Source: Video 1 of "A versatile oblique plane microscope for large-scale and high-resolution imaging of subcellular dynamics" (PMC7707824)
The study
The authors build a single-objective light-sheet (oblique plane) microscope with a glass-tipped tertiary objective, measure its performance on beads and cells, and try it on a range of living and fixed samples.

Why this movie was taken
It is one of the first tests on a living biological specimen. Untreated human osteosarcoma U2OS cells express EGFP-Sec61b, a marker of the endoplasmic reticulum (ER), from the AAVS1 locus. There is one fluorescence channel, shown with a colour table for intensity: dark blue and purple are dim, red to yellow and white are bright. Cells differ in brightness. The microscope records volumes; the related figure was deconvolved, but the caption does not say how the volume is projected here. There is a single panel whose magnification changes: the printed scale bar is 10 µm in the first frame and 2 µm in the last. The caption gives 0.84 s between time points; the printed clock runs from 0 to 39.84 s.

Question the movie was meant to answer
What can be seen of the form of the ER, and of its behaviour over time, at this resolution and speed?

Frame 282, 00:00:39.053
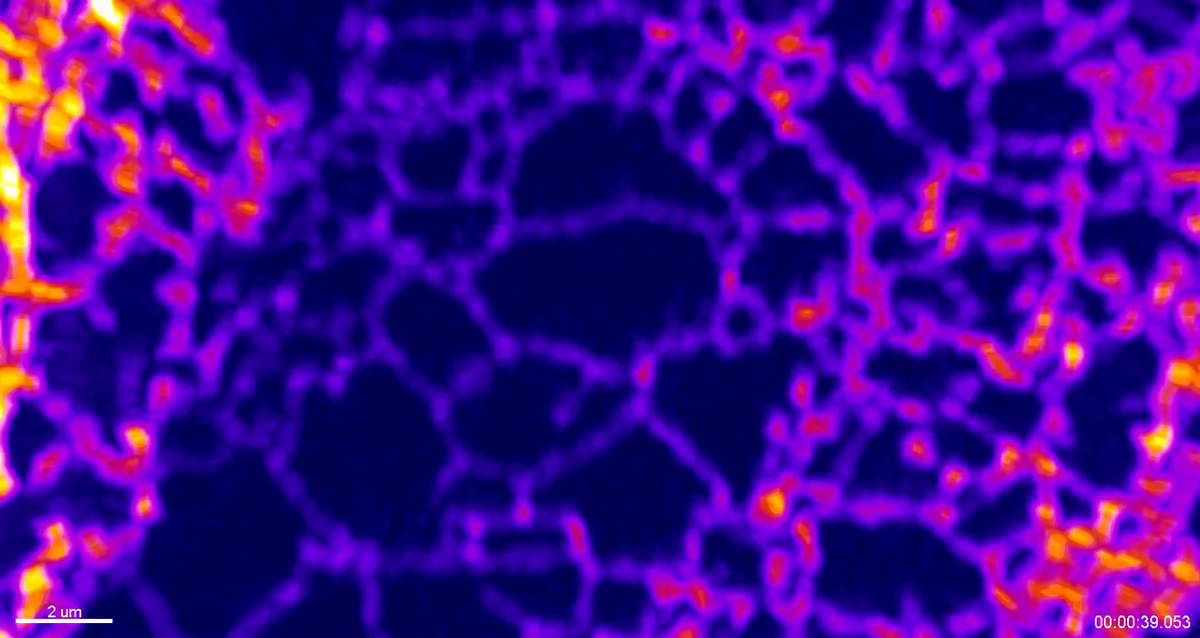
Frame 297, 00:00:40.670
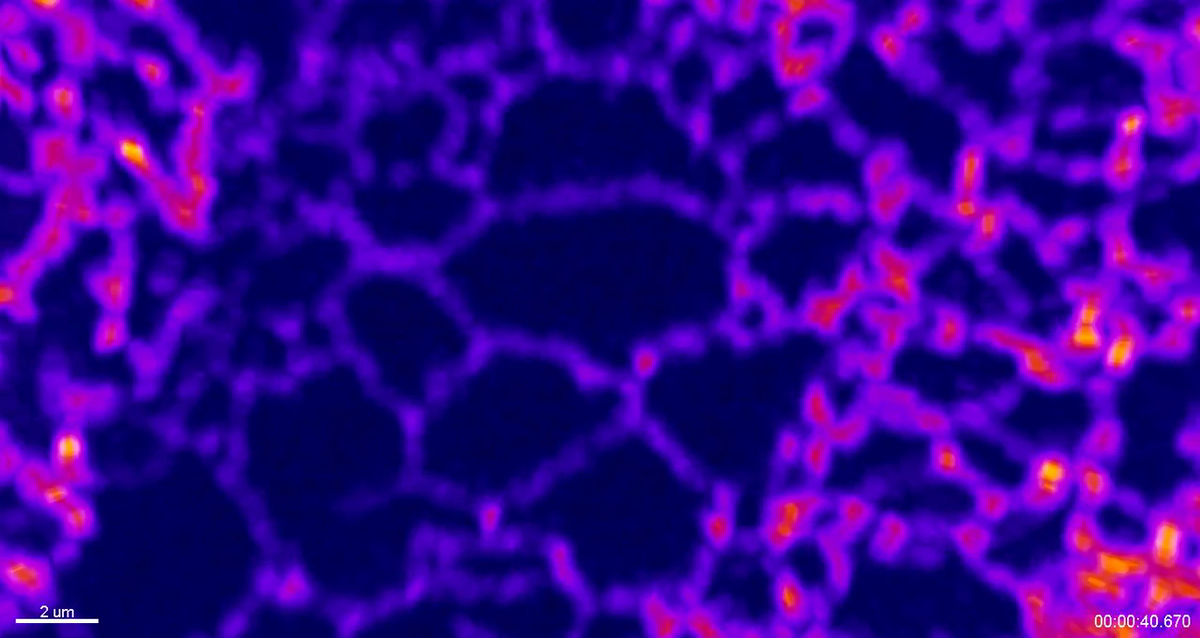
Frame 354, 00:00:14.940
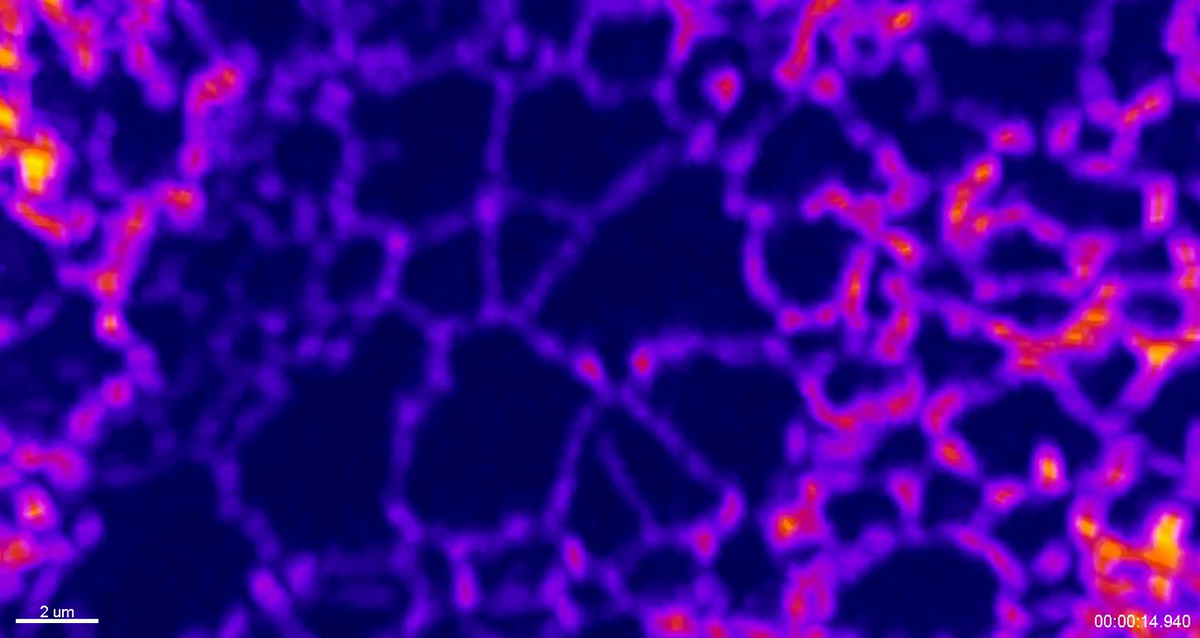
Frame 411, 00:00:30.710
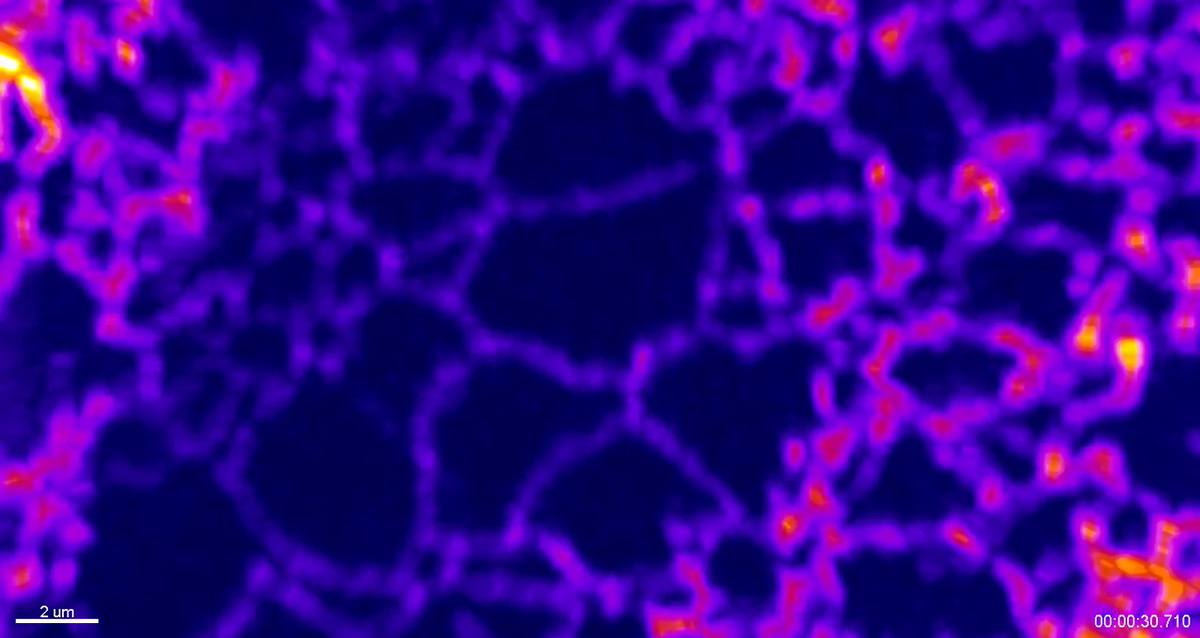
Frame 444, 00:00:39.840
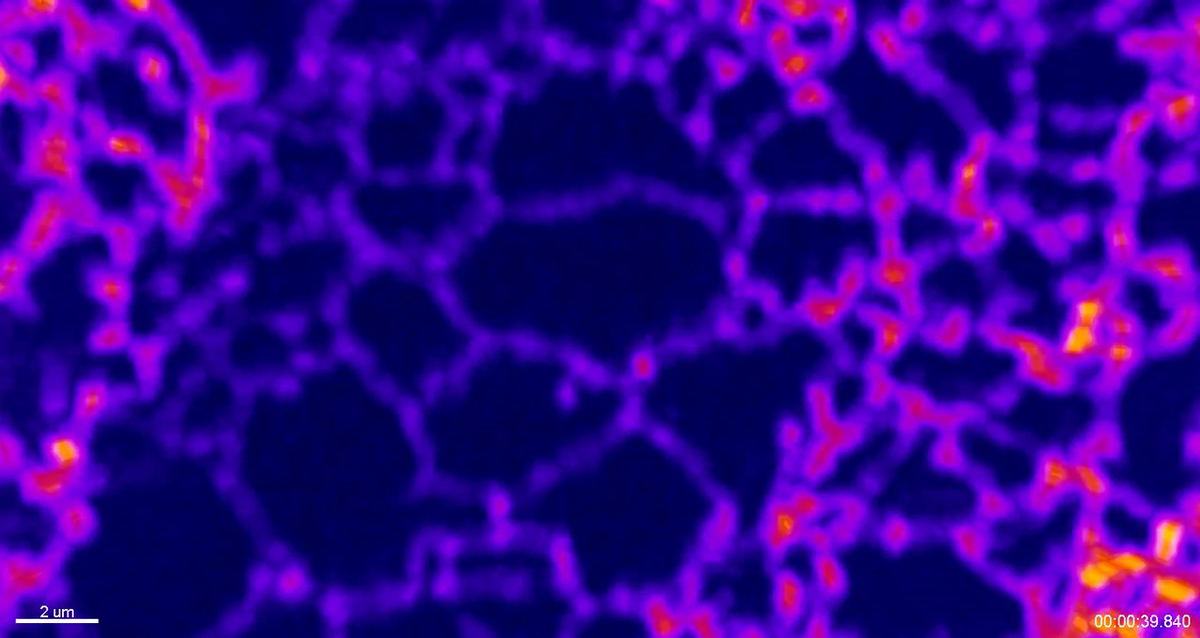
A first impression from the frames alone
A faint thread spans a gap first, then reaches normal tubule brightness without an obvious growing tip. Seen: at about 30.7-32.4 s a very dim oblique line crosses the open gap toward the junction on the long tubule. By 35.7 s a clear tubule lies on nearly the same path and closes the rounded polygon. This differs from the tip-led growth in the notes, because the span seems to be present before the full signal. Inference: a very thin tether, perhaps left behind as two tubules part or slide, may fill with membrane and Sec61β and mature into a tubule. A normal tubule rising into the imaged depth, or one that moved during the volume, could look the same.

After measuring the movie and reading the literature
A new ER tubule starts faint, then brightens
In one living human cell, one new tube of the endoplasmic reticulum appears across an open gap within a second while still faint, then roughly doubles in relative brightness as it shortens; fast ordinary growth explains this better than an old thread filling up, but the images are too slow to show the growth itself.

What cannot be tested comes first: there are no raw depth planes, no volumes faster than 0.83 s and no width measurement below resolution. This is one event in one cell.

The endoplasmic reticulum keeps sending new tubules across its open polygons. The first reader saw a faint thread span a gap and later reach normal brightness, with no growing tip, and proposed a leftover tether filling with membrane.

The thread is real: 7-13 grey levels over the first six volumes, against at most 1.4 in empty gaps. It appears at 29.88 s, one volume earlier than reported. Relative to an established tubule it averages 0.32 early and 0.58 late. It therefore ends as a dim tubule, not at the reference level, and it flickers.

No bright tip is seen. A faint spot on the near third of the path at 29.05 s, with the far half still empty, may be a stub. It is weak evidence, since faint spots turn up in 8-18 of 49 volumes in three other polygons, and a later blob in this polygon makes no tubule. The stronger argument is sampling: 2 of 5 other new tubules (B and G) jump from a short stub to a full span between volumes. Missing a tip is therefore expected. Published speeds, 1.09 ± 0.75 µm/s, make this crossing fast but plausible.

The tether reading fits poorly. The mid-gap was empty for about 12 volumes, though a thread below about 5% of normal signal would escape notice. 'Thin' is not shown, because fitted width is not reduced.

Why it brightens is open. It shortens from 2.67 to about 1.6-1.7 µm, and label times length stays flat, with a late/early ratio of 1.07 (95% interval 0.80-1.46). Gathering the same label into less length would fit, but modest inflow is not excluded. Tubule B also brightens while shortening, yet its label times length halves, and D does not brighten. So I claim no general rule. Faint birth is not general either: among the other five, one is clearly faint, two are near half the reference and two are at 0.7 or more. The present tubule is the faintest of six, which also keeps a depth or focus explanation alive (about 15%).

The paper says only that tubules are highly dynamic; its Figure 3A inset is a still, and the movie is deconvolved and histogram-matched, which may exaggerate faintness. Fast spawning and tension-driven shortening are established in PMC11494354. What is left is one tubule's faint-to-brighter course, for which I found no report in a few searches and partial reads. Interest is low.

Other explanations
A. Tether left as two tubules part, later filling (first reader): about 7%. AGAINST: mid-gap empty for about 12 volumes, anchors not in visible contact just before. FOR: a thread below about 1.4 levels (about 5% of an established tubule) would be missed, and label inflow up to 1.5-1.7-fold is within error.
B. Normal tubule entering the imaged depth, or focus change: about 15%. FOR: no depth planes, projection unstated, normal fitted width, volume-to-volume flicker, fainter than other births. AGAINST: cell volumes were scanned with axial resolution about 0.5 µm after deconvolution; the reference tubule stays at 21-36.
C. Smear or partial growth within a volume: about 5%. AGAINST: faintness lasts 5-6 volumes.
D. Deconvolution or display artefact creating the line: about 3%; it persists far above the null. Nonlinear deconvolution may still exaggerate faintness.
The small remainder: other, e.g. a tubule that slid in sideways.

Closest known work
PMC11494354 (opened), the nearest: new tubules in COS7 spawn, cross polygons at 1.09 ± 0.75 µm/s, fuse or retract, and tension slides junctions. Same: the crossing, fusion and shortening. What is left: only that one newborn tubule here is faint and brightens; passages read do not report brightness at birth.
PMC6876568 (opened): reticulon-containing nanotubes narrow while pulled in vitro; COS-7 branches transiently extend, contract and tether. Differs: fission under reticulon overexpression.
PMC6314542 (opened): STED diameters of Sec61β-labelled tubules, brightness as a guide to thickness; no new-tubule time course in passages read.
Abstracts only: PMC8355327, PMC6742417, PMC7090928.

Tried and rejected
General rule that tubules are born faint: rejected, C and D are born at 0.7 or more of the reference, B and G near 0.5. General conservation of label during shortening: not supported, B halves. Stub as firm proof of a tip: weakened by the faint-spot counts. First path tracing without a corridor escaped onto bright neighbours, replaced. Locating the region in the wide view failed (correlation at most 0.40), not used; it is in any case the same recording. Fixed-line fifths mix drift with brightness and serve only for onset. The empty-box maxima in a check touch a neighbour and are not used. No width difference supports a thin tether.

